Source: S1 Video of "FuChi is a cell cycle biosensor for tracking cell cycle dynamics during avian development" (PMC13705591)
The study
The authors build a three-part reporter, H1.0-Fucci(CA)2, put it into chicken cells and into a transgenic chicken line, and test how it behaves in culture and in embryos.

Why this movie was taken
It is part of the first test of the reporter in cultured chicken cells, alongside an older design filmed separately. The cells are DF1, an immortalised chicken fibroblast line, with the reporter stably integrated by piggyBac; no drug treatment is described for the filming. Cyan: H1.0-mCerulean, a linker histone fusion meant to label chromatin at all times. Magenta: mCherry-hCDT1(1/100), a fragment designed to be degraded in S phase. Green: mVenus-hGMNN(1/110), a fragment designed to be degraded from late mitosis through G1. Overlapping colours can look white or pale. Single merged panel, confocal (z-stacks taken), one image every 10 min; the printed clock runs from 0 to 2870 min (about 48 h). Scale bar 50 µm. A white circle surrounds one cell in the first frame; the caption does not explain it. Some file frames are repeats.

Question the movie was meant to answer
How do the three fluorescent signals in individual chicken cells change over time, and how do they relate to cell division?

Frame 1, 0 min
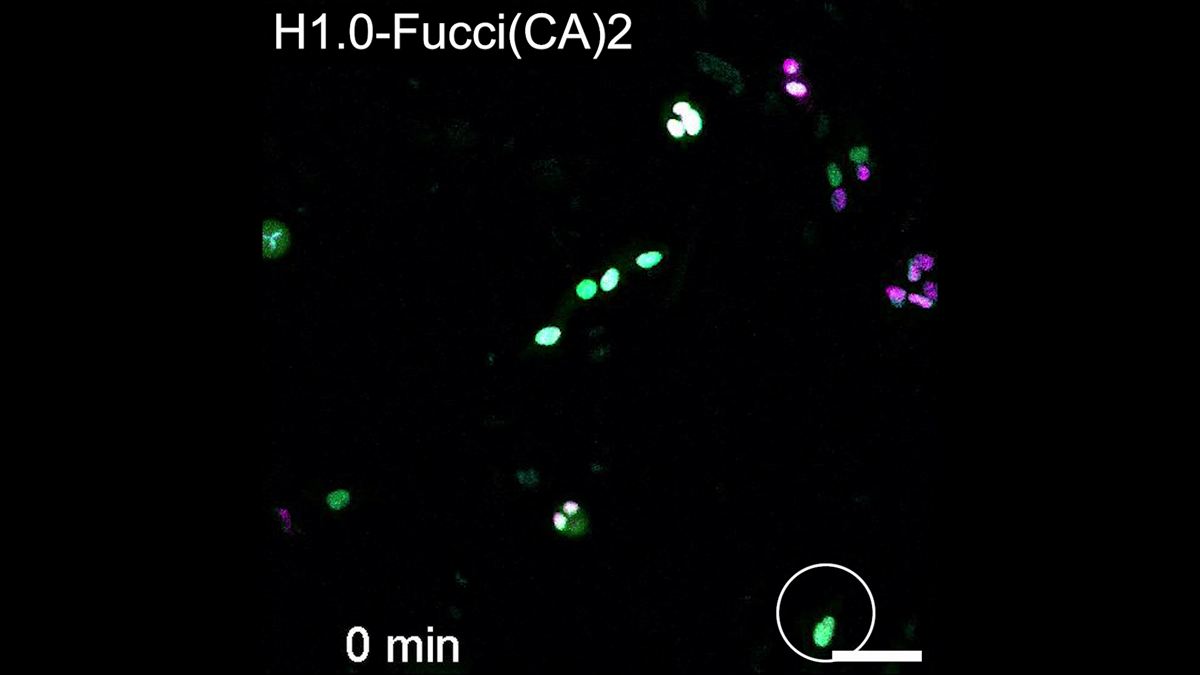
The system is a sparse population of DF1 chicken fibroblasts whose cell-cycle machinery is read through protein destruction. In other vertebrate cells, CRL4-Cdt2 destroys the CDT1 fragment on replicating DNA, while APC/C-Cdh1 destroys the geminin fragment from late mitosis through G1 (PMC10958192, PMC8155957). If chicken ligases recognise these human fragments, G1 nuclei should hold CDT1 alone, S-phase nuclei geminin alone, and G2 and early mitotic cells both, with H1.0 marking chromatin throughout. The movie tests whether single cells follow that order around division.

The population starts unsynchronised. The circled nucleus and the central row of four are geminin-rich but already carry some CDT1 (mean signal about 60 to 110, against about 20 in a dimmer geminin nucleus elsewhere), so they are probably late in S phase or entering G2, and the dim nucleus is the clearer S-phase candidate. The cluster at the edge of the field is rich in CDT1, as expected in G1. CDT1-rich and geminin-rich nuclei sit side by side, so neighbours can occupy different phases. One rounded cell at the opposite edge is in mitosis: H1.0 outlines condensed, Y-shaped chromatin, possibly on a multipolar spindle, and geminin fills the cell, consistent with nuclear envelope breakdown. The brightest lobed cluster carries all three signals, suggesting G2, but saturation makes that uncertain. A rounded cell with compact, bright bodies may be dying or multinucleate. Faint bodies could be weak expressers or drifting material; one frame cannot tell.

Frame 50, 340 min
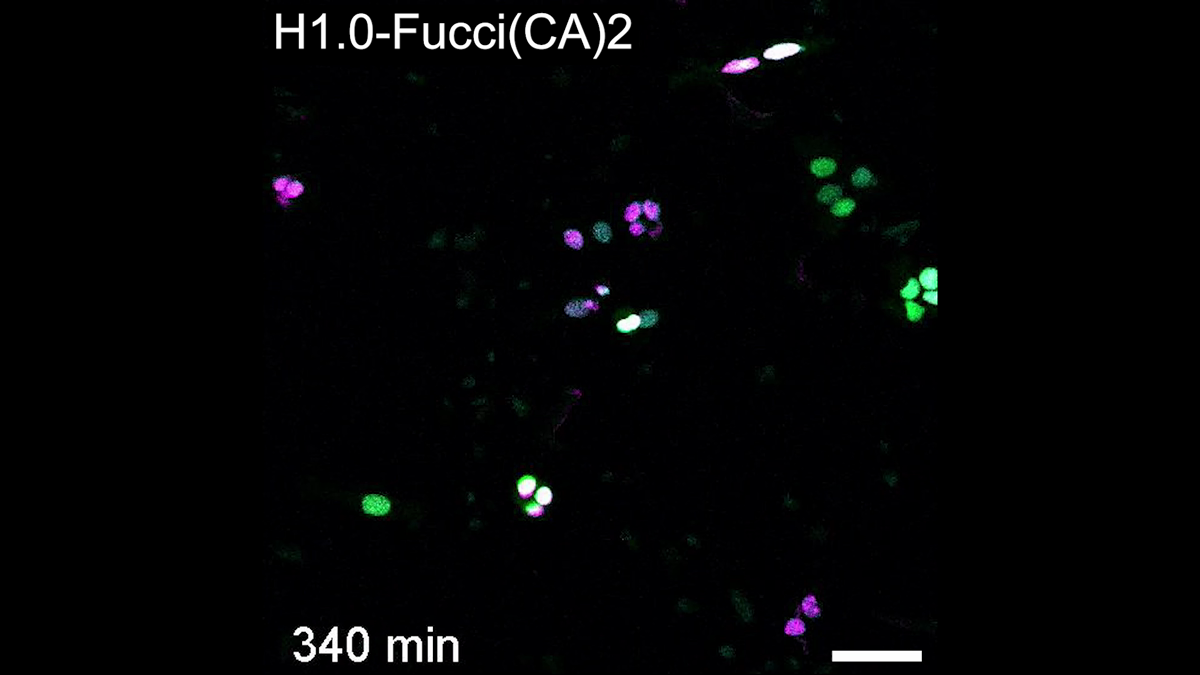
The reporter now follows individual chicken cells through division and into the next S phase, so chicken ligases probably do recognise the human fragments. In the circled cell CDT1 climbs steadily from the start, more than doubling by 170 min, as expected in G2. Geminin spills around condensing chromatin at 180 min, H1.0 forms a plate at 200 min, and by 210 min the chromatin has separated with geminin almost gone, so APC/C acts within about 10 min. Two CDT1-rich nuclei remain at 260 min.

In the central row, two cells leave four CDT1-rich daughters by 180 min. By 340 min some nuclei there show mainly H1.0, probably because CRL4-Cdt2 has destroyed CDT1 before geminin builds up. The edge cluster and the CDT1-positive members of the upper group make the G1-to-S switch nucleus by nucleus, and the visible nuclei there now all carry geminin.

The mitotic cell lost its geminin haze within 10 min, then became a CDT1-rich lobed cluster, which supports a multipolar division. The brightest lobed cell rounds up, fills with geminin by 110 min and leaves the imaged depth after 130 min; a tight CDT1-rich group of four appears some distance away by 210 min, its lineage unproven. The rounded cell with bright bodies keeps all three signals and tumbles, so it is loosely attached and possibly multinucleate. The faint bodies change place every 10 min, so most are drifting material rather than weak nuclei.

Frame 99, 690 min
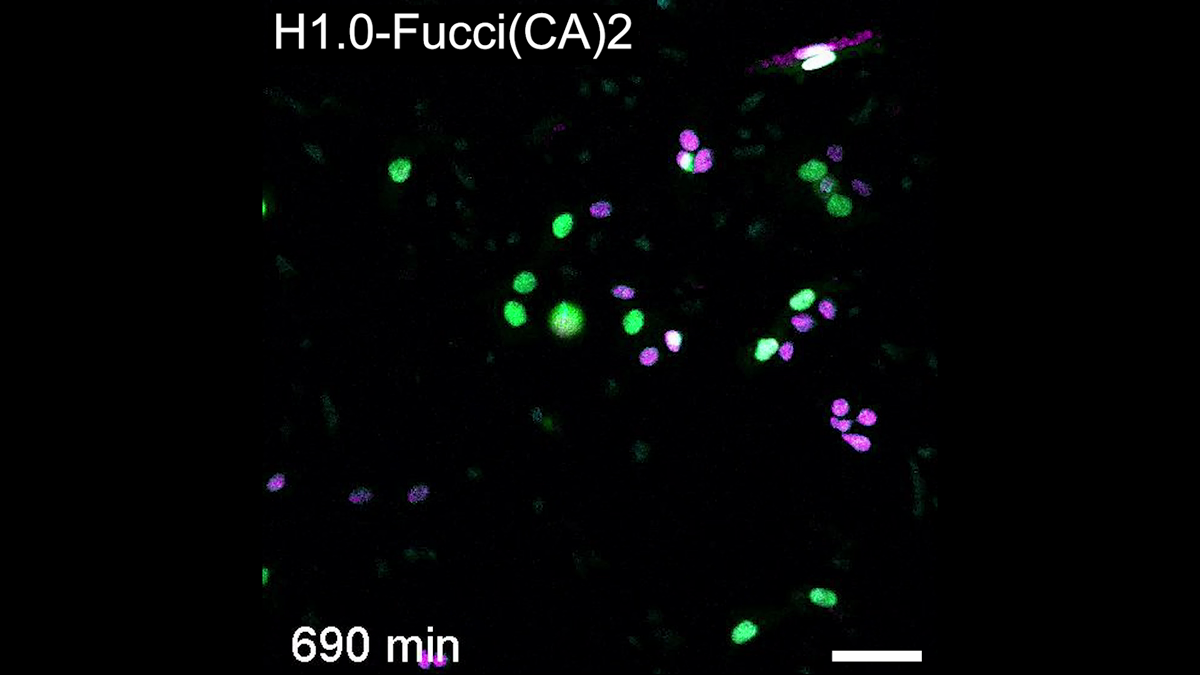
Division is now repeating across independent lineages, so the reporter's order looks like a general DF1 cycle. In the second circled cell CDT1 starts rising by about 300 min, probably marking G2; geminin surrounds a chromatin plate at 490 min, and by 510 min the chromatin has separated free of geminin, leaving two CDT1-only nuclei still in G1 at 690 min. In the centre, the brightest triple-labelled cell rounds up and its signals spread at 390 min, then yields two CDT1-rich daughters soon afterwards, as expected once APC/C clears geminin. The geminin-rich groups of four also begin dividing asynchronously, leaving CDT1-only nuclei beside geminin-positive neighbours.

The pair near the bottom, daughters of the first circled cell, runs the other way: CDT1 fades from about 440 min and both nuclei carry geminin by 500 min, one slightly ahead. That is the G1-to-S switch about 4 to 5 h after their birth. Two nearby clusters instead keep mostly CDT1 for hours, suggesting longer G1 or arrest.

The cell with bright bodies is the large rounded one that geminin fills at 690 min. It had been round and tumbling since the start, so rounding alone did not signal mitosis; envelope breakdown or death remain possible.

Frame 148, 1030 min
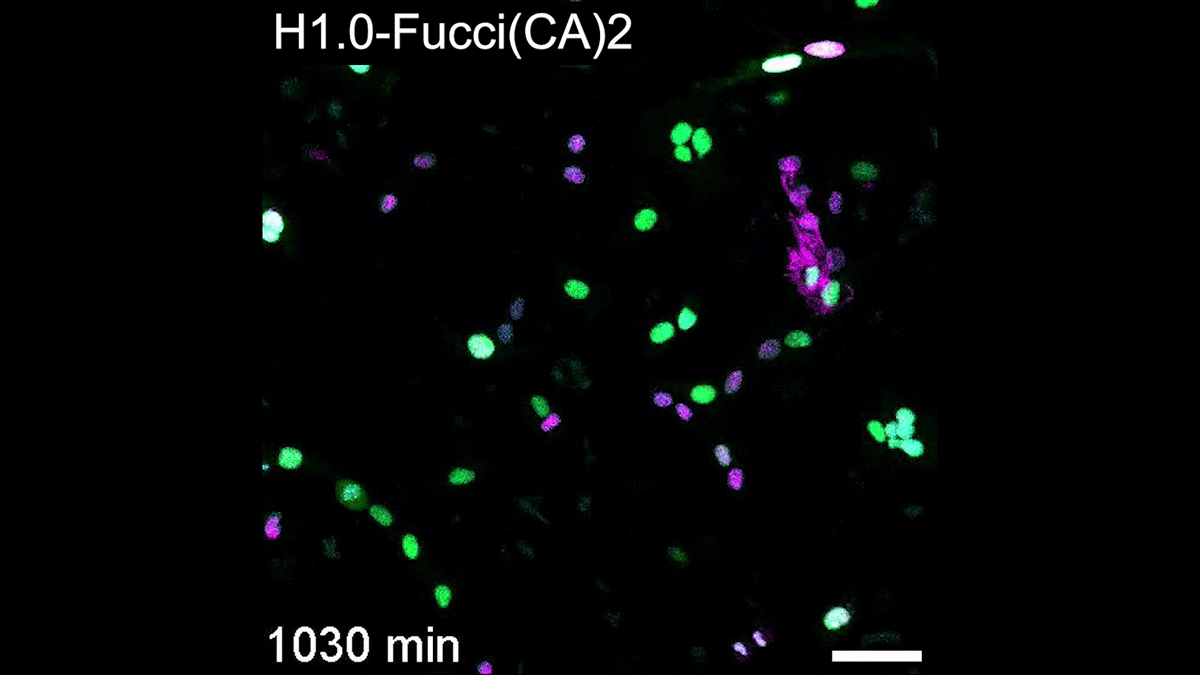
The DF1 cells now show that the reporter can be timed through whole phases. The bottom pair, geminin-positive since about 500 min, keeps CDT1 low until about 660 to 700 min and then regains it steadily, as expected from S phase into G2. By 1020 min one sister has separated its chromatin, while the other still looks like G2, so S through mitosis takes roughly 8 to 9 h and the whole cycle, from birth at 210 min, about 13.5 h. A third circled cell fills with geminin by 840 min and splits into two geminin-free chromatin bodies by 860 min, which are CDT1-positive by about 880 min.

At 950 min geminin fills several cells around condensed H1.0 chromatin (a plate, a ring), consistent with envelope breakdown; CDT1-only pairs nearby by 1030 min are probably their daughters.

The two long-CDT1 clusters switch to geminin (upper by 850 min, lobed by 950 min), so they were in slow G1, not arrested; the upper one had held CDT1 for about 600 min. Their nuclei switch nearly together, perhaps sharing cytoplasm.

The large rounded cell has detached: it drifts across the field, still geminin-filled, and a CDT1-rich rounded body with compact H1.0 at the edge by 860 min may be the same cell after losing geminin. The fibrous, extranuclear CDT1-channel signal is unrelated. It sweeps in as loose sheets at 800 min and lodges against cells by 840 min, so it is probably debris.

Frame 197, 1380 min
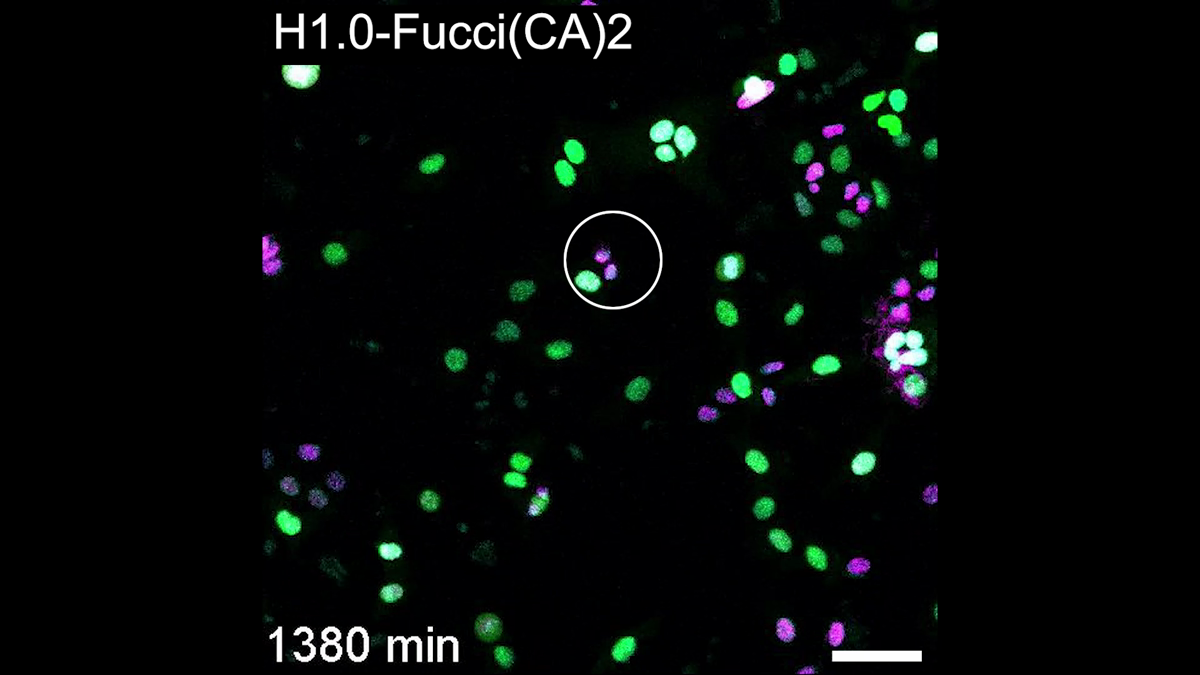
The DF1 cells are now showing that G1 varies in length more than the reporter's order does. The remaining bottom sister, read earlier as G2, fills with geminin around an H1.0 plate by 1110 min; by 1140 min its chromatin has separated into two bars and geminin has dropped, as expected once APC/C acts around anaphase. It divides about 2 h after its sister, although both entered S phase almost together. Both sisters' daughters appear still to hold CDT1 at 1380 min, so the earlier pair has spent about 350 min in G1. By contrast, a bright central cell divides by 1110 min, and its daughters carry geminin by 1300 min, a G1 near 3 h.

The fourth circled cell pales from 1220 min (CDT1 returning in G2), then becomes two small CDT1-rich nuclei beside a geminin-positive neighbour by 1380 min. The upper group of three pales together, again suggesting shared cytoplasm.

The fibrous CDT1-channel signal shifts toward the lobed cluster without cycling, as expected of drifting debris rather than a living cell.

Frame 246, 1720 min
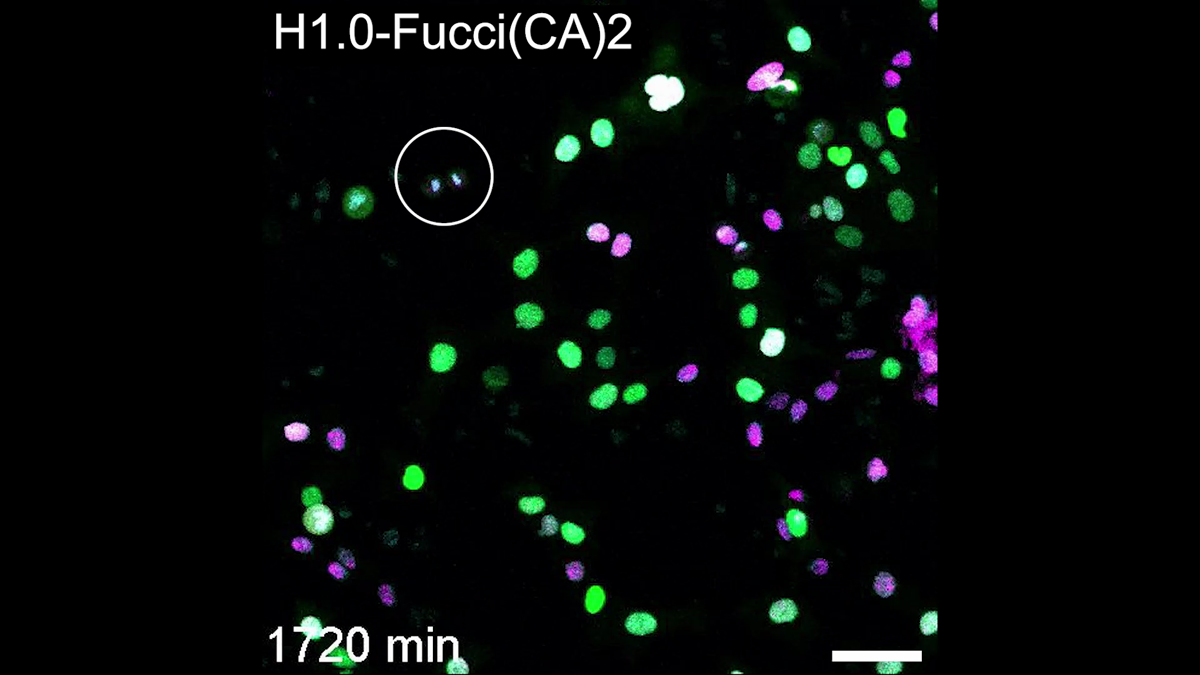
The DF1 reporter now catches mitotic exit in neighbouring cells, and geminin loss again goes with chromatin separation. The fifth circled cell gradually pales from 1460 min as CDT1 probably returns in G2; by 1720 min it is two compact H1.0 bodies almost free of geminin, as expected after APC/C activation in anaphase. Its neighbour lags slightly, with geminin still filling the cell around condensed chromatin. Near the fibrous signal, two adjacent geminin-filled cells at 1610 min become two separated chromatin pairs by 1640 min; four CDT1-positive nuclei nearby at 1720 min are probably their daughters.

The geminin-positive cell beside the fourth circled pair divides at about 1440 min. Its two daughters lose CDT1 and carry geminin by 1680 min, a G1 near 4 h. The fourth circled cell's own daughters, born about 70 min earlier, are still CDT1-rich and only begin to pale by 1720 min, so the younger pair enters S phase first: time since division does not set the order.

The lobed cluster fills with geminin at 1500 min and is a group of CDT1-rich lobes by about 1600 min, supporting coordinated mitotic exit in shared cytoplasm without full separation. The upper trio stays triple-positive and undivided, suggesting prolonged G2.

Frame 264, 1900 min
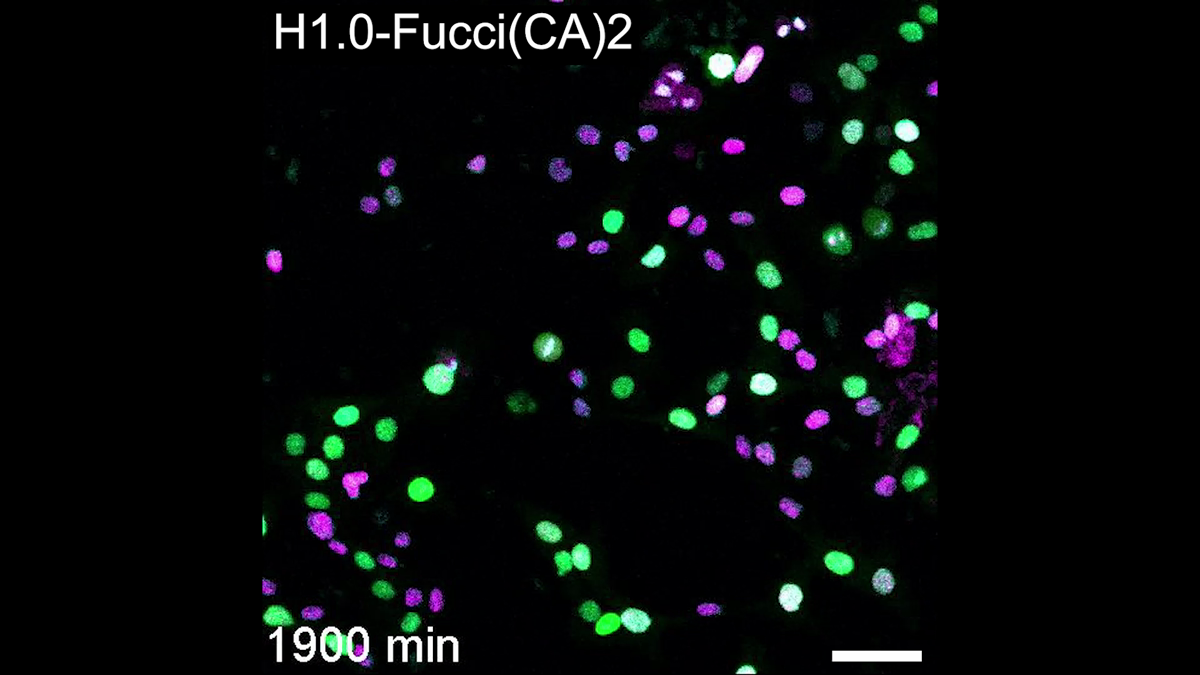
A wave of mitoses passes through the DF1 population, and the upper trio now enters division as one unit. Geminin shows in its shared, still-angular cytoplasm by 1830 min; by 1850 min it is a single rounded cell, with condensed, multi-armed H1.0 chromatin by 1870 min. Geminin drops at about 1890 min, and by 1900 min three main chromatin masses sit in CDT1-filled cytoplasm almost free of geminin. This strongly supports shared cytoplasm, and probably a multipolar anaphase after APC/C activation.

The two geminin-rich cells beside it divide about 50 min apart, leaving four CDT1-positive nuclei by 1870 min. Several central cells follow the same order, while another still holds geminin around a plate at 1900 min. The fifth circled cell and its neighbour also leave CDT1-positive daughters.

The fourth circled cell's daughters pass through a three-signal overlap and become geminin-rich between about 1760 and 1800 min, one sister slightly ahead. Their G1 lasted about 6.5 h, against about 4 h in the neighbouring pair.

One geminin-bright, bilobed nucleus on the right condenses at 1740 min and parts into two clumps that keep geminin and fade through 1880 min. An ordinary exit would have cleared geminin, so it is possibly dying or dividing abnormally.

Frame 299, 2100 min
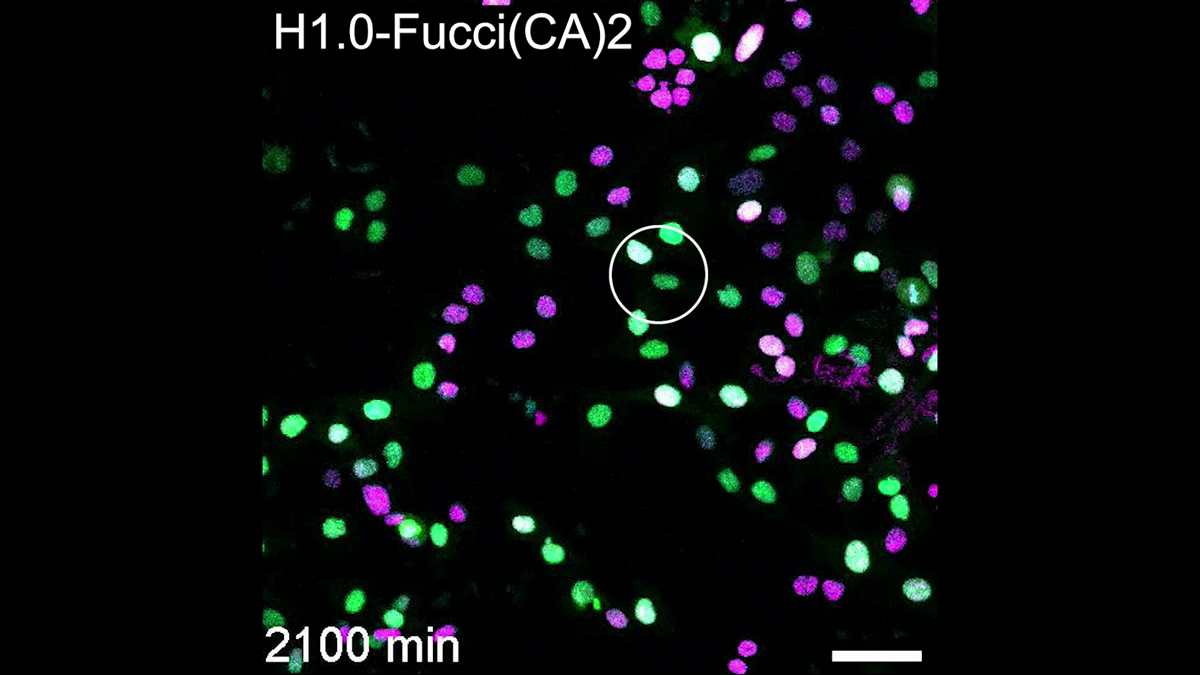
The DF1 cells now show both reporter switches side by side. Geminin is lost at mitotic exit and gained at S entry. The central cell with a metaphase plate at 1900 min has two separated H1.0 masses almost free of geminin by 1920 min, then two CDT1-rich nuclei. Two pale, triple-labelled G2 cells near the bottom follow the same path: one reaches anaphase by 1980 min, while the other still holds geminin around a plate at 2040 min and leaves a CDT1-positive pair by 2100 min.

The sixth circled cell whitens without dividing, probably as CDT1 returns in G2. A CDT1-positive neighbour appears to turn geminin-positive by 2040 min. The upper-left trio also enters S by then, and four nuclei to its right follow by 2100 min.

The fused upper trio re-forms at least six small CDT1-rich nuclei in one tight cluster. This supports aberrant chromosome segregation with failed cytokinesis; all remain in G1, consistent with a shared regulatory state.

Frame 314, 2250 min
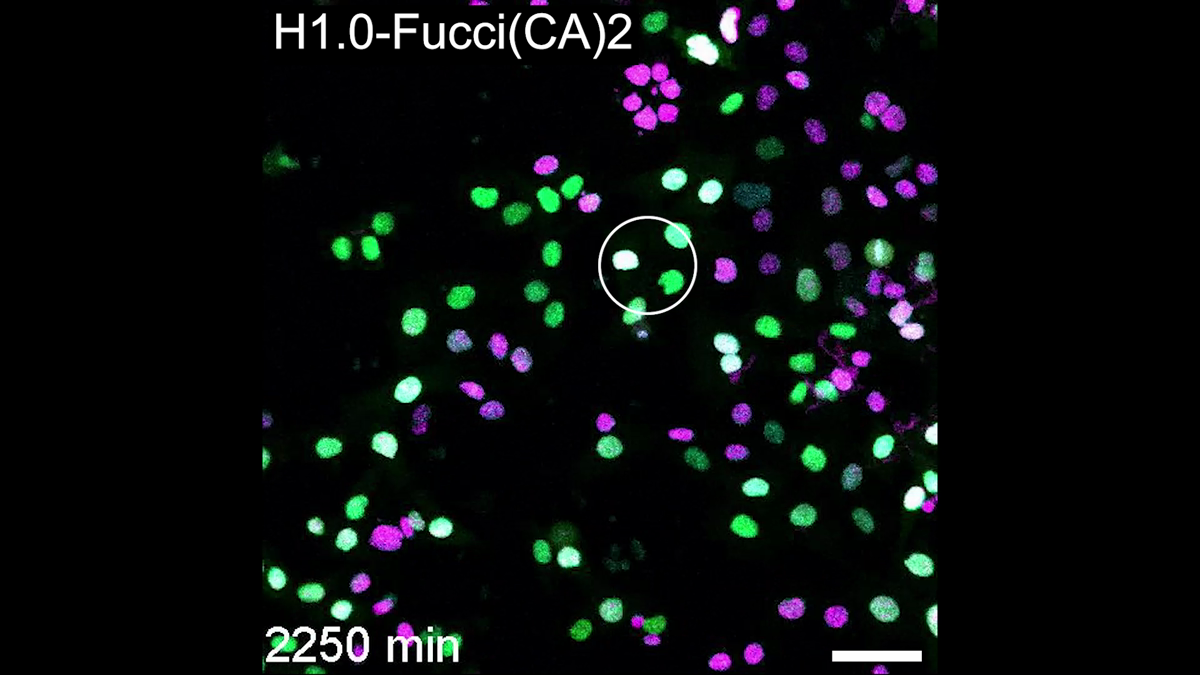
The DF1 cells show that the G1-to-S switch can pass through brief three-signal overlap. Two bright, paired CDT1-rich nuclei in the centre turn white by 2180 min and geminin-rich by 2250 min without dividing; two bright single nuclei do likewise. Geminin probably accumulates before CRL4-Cdt2 has cleared CDT1. Overlap alone therefore does not identify G2; the direction of change does. The circled nucleus moves the other way, from geminin-rich to nearly white, consistent with CDT1 returning in G2, and remains undivided.

Mitotic exit keeps its order. At the right, a geminin-filled cell with an H1.0 plate has two separated chromatin masses by 2120 min. Near the fibrous signal, another goes from plate at 2180 min to two CDT1-rich daughters by 2220 min; a bottom cell follows by 2250 min. APC/C activation probably drives each geminin loss.

The multinucleate cluster remains uniformly CDT1-rich about 350 min after its failed division, so it has not visibly entered S phase.

